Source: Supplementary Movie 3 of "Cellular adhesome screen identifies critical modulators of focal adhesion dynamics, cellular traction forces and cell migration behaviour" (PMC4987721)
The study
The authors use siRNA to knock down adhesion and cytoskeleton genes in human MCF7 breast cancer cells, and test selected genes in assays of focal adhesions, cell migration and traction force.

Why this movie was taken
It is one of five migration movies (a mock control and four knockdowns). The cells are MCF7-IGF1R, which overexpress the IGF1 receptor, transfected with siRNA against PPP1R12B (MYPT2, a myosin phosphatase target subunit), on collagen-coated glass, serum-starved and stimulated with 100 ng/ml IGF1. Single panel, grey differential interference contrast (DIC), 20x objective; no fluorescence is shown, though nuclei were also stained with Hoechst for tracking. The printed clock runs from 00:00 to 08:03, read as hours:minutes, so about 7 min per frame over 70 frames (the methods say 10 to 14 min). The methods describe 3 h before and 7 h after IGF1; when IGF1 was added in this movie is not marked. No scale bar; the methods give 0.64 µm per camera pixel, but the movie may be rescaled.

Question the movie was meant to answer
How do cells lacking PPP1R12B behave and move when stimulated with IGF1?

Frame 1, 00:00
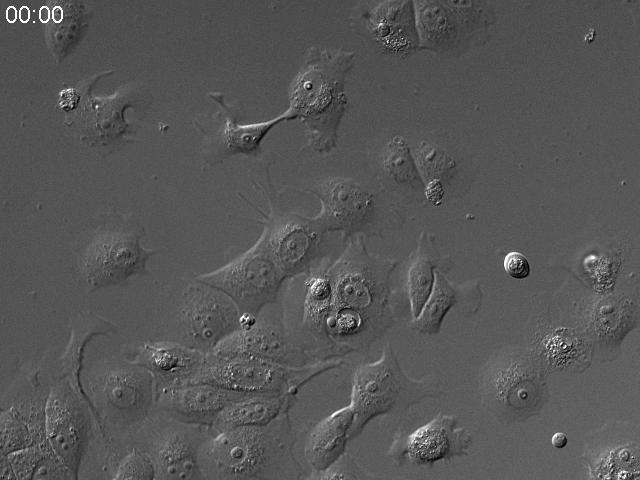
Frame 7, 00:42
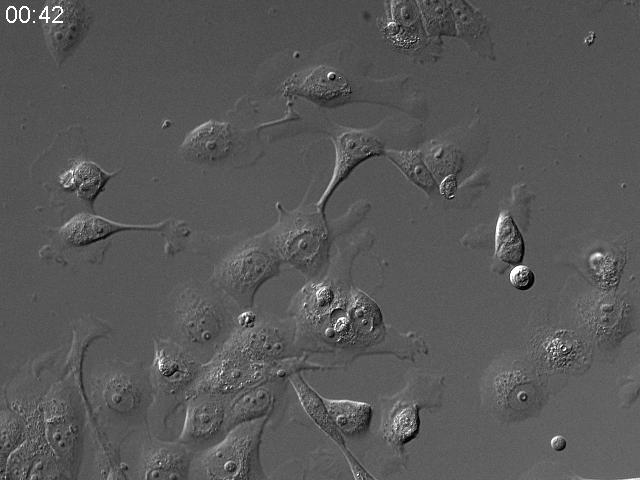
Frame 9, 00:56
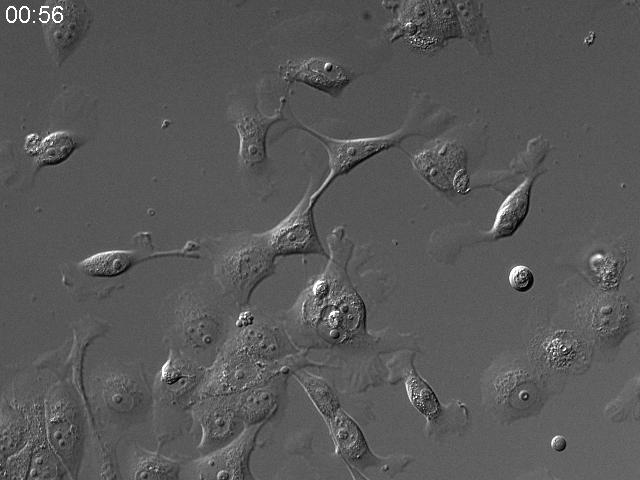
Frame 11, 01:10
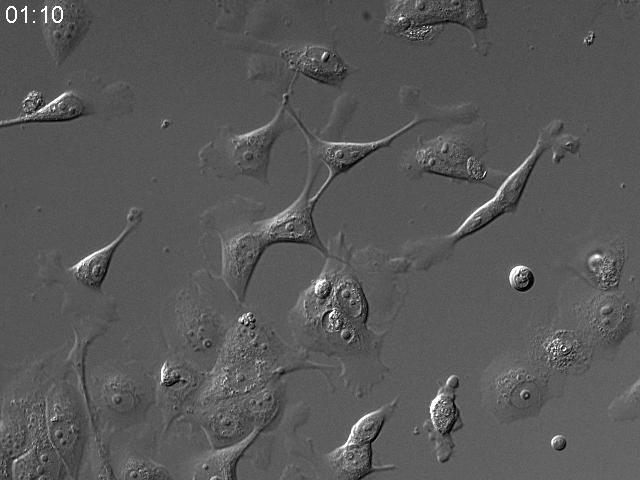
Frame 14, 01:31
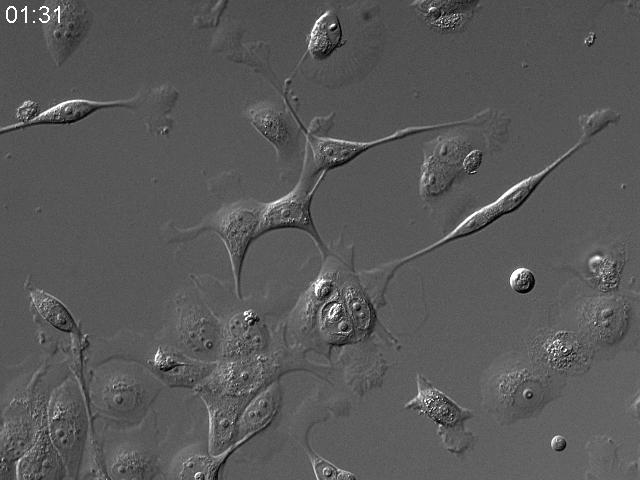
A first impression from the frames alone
The cluster carries two different inclusions, one in a crescent vacuole and one that becomes compact and refractile. Seen: besides the granular body in its crescent-sided space, a second granular rounded body sits on the opposite side from 00:00, shows a bright crescent around 01:52, lies at the lower left by 05:01 and is a smaller, bright sphere through 08:03. The vacuolated body also looks more tightly ringed late on. The cluster remains motile throughout. Known: MCF7 cells form cell-in-cell structures and can take up dead cells. Inference: two internalised cells or corpses at different stages, or one internal and one attached. Entosis driven by myosin would be relevant to a myosin-phosphatase knockdown, but no entry is seen and both were present at the first frame.

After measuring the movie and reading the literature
Two different dead-cell-like bodies ride one cell cluster
A moving group of breast cancer cells carries two granular bodies that look like cell remains, one that appears to sit in a clear pocket and one with no visible pocket that ends as a small bright ball; granular or bright bodies on or in cells also appear in all four other migration movies, including the control.

What cannot be settled comes first. Showing that a body is inside a cell needs DNA, membrane or depth information, which this single-plane DIC movie lacks. My substitutes did not help: a vacuole template found body A beyond background in 0 of 70 frames, a composite template favoured B (23 of 35) over A (16 of 35), and reversed edge shading appeared at A in only 18-23 of 70 frames. An obvious empty vacuole in the mock movie also scored weakly, so these tests are insensitive, but they give no support.

What is seen, in one cluster of one movie, is this. Breast cancer cells sometimes carry remains of other cells, because a neighbour burrowed in (entosis) or a corpse was swallowed. Two granular bodies are present in all 70 frames. A appears, by eye, to lie off-centre in a rounded clear space against a nucleus with one large nucleolus. B ends as a compact bright sphere. Its bright-to-dark distance is 14.0 px in frames 1-13 and 11.2 px in frames 47-70; its contrast hardly changes.

Two points of the first reading need correcting. The bright crescent at 01:52 is not a second vacuole: B is shaded like a raised object in 65-70 of 70 frames, as are a free round cell and a bead. And B cannot be followed as one sphere: in about frames 20-37 a nucleus with its nucleolus occupies the place under a bright dome. The late sphere may be the early body condensed, or a different thing.

The likeliest reading is an internalised cell or corpse for A (about 65%) and a second corpse, inside or stuck on, for B (about 60%). Death, internal position, digestion and origin are inferred, not shown.

Nothing ties this to the knockdown. By eye, granular or refractile bodies on or in cells occur in 4 of 4 other migration movies, mock included; a ringed body beside another granular body is clear in 1 of 4, RAC2. I made no blinded counts, so frequencies are untested. Both bodies predate the recording.

The source paper's searched text returned nothing on engulfment, and Figs. 4-6, S3 and S4 show speeds, adhesions and forces only. The nearest paper opened, PMC5624876, reports entosis in 1.5-2% of adherent MCF7 cells, one to four inner cells per host, two stages within a single host, and shrinkage over hours. Only the siRNA and IGF1R setting is new, with no sign that it matters. This is an ordinary, unresolved example.

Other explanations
1. B early and B late are different things (about 35%). For: a nucleus with a nucleolus occupies B's place in about frames 20-37. Against: a dense bright cap persists near the tracked site and a granular body emerges there at frame 38.
2. B is an adherent corpse on the upper surface (about 50% within the corpse reading). For: raised shading in 65-70 of 70 frames, no gap. Against: late B lies within the cell outline in projection, which an adherent corpse could also do.
3. A is a fluid vacuole with the host's own material (about 15%). For: mock shows an apparently empty round vacuole. Against: A's core is coarse and about 16 px wide.
4. A is a corpse lying on or between cells with a halo, not in a vacuole (about 10%). For: vacuole tests failed. Against: by eye a closed rounded boundary surrounds it in many frames.
5. A is a live inner cell (about 10%). Against: no nucleus seen in the core.
6. Focus or optical artefact: under 5%; both persist 70 frames and move with cells.
7. Knockdown-driven entosis: under 5% on this evidence; not tested.

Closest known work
Nearest: PMC5624876 (opened, passages read), entosis in adherent MCF7 and A431. Same: MCF7 on a substrate, round inner cell in a large vacuole, crescent nucleus pushed aside; 1.5-2% of cells; one to four inner cells; electron micrograph of two inner cells at stages I and V in one host; shrinkage over hours; 9 of 13 inner cells degraded, 4 exited. Differs: there membranes, nuclei and the sequence from entry were documented; no PPP1R12B knockdown or IGF1R line. Left as new: only the setting (PPP1R12B siRNA, IGF1R-overexpressing cells), without evidence that it matters.
PMC9402552 (opened): glucose-starved MCF7, about 5% entosis, LAMP1 and Hoechst, ROCK inhibitor. Differs: starvation of glucose, fixed counts.
PMC6695441 (opened): normal cells take up necrotic neighbours with crescent host nuclei; fits the corpse-uptake alternative. Differs: normal lines.
PMC12524069 (opened): says MCF7 entosis occurs under matrix-deprived conditions, in tension with PMC5624876; mentions ROCK inhibiting myosin phosphatase. No PPP1R12B in passages read.
PMC9102690 (opened): review of entosis and Rho/ROCK.
A search on entosis and myosin phosphatase returned no PPP1R12B entosis paper among its hits.

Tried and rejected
- Low-index sphere template: A beyond null 0 of 70. Composite core-in-vacuole template: A 16 of 35, B 23 of 35 above null 95%. Fixed-radius reversed shading at A: 18-23 of 70. None supports the vacuole, and the shading test is also weak on a visible mock vacuole.
- Best-radius dipole scans: positive at B in 70 of 70 and negative at A in 60 of 70, but they pick the best of many radii, so they are biased; replaced by a check.
- Reading the 01:52 crescent as a second vacuole: rejected, raised shading.
- Smooth continuous shrinkage of B: not accepted, gap in identity in about frames 20-37.
- Knockdown-specific reading: unsupported.
- Drift from a corner region: unusable because cells move through it.

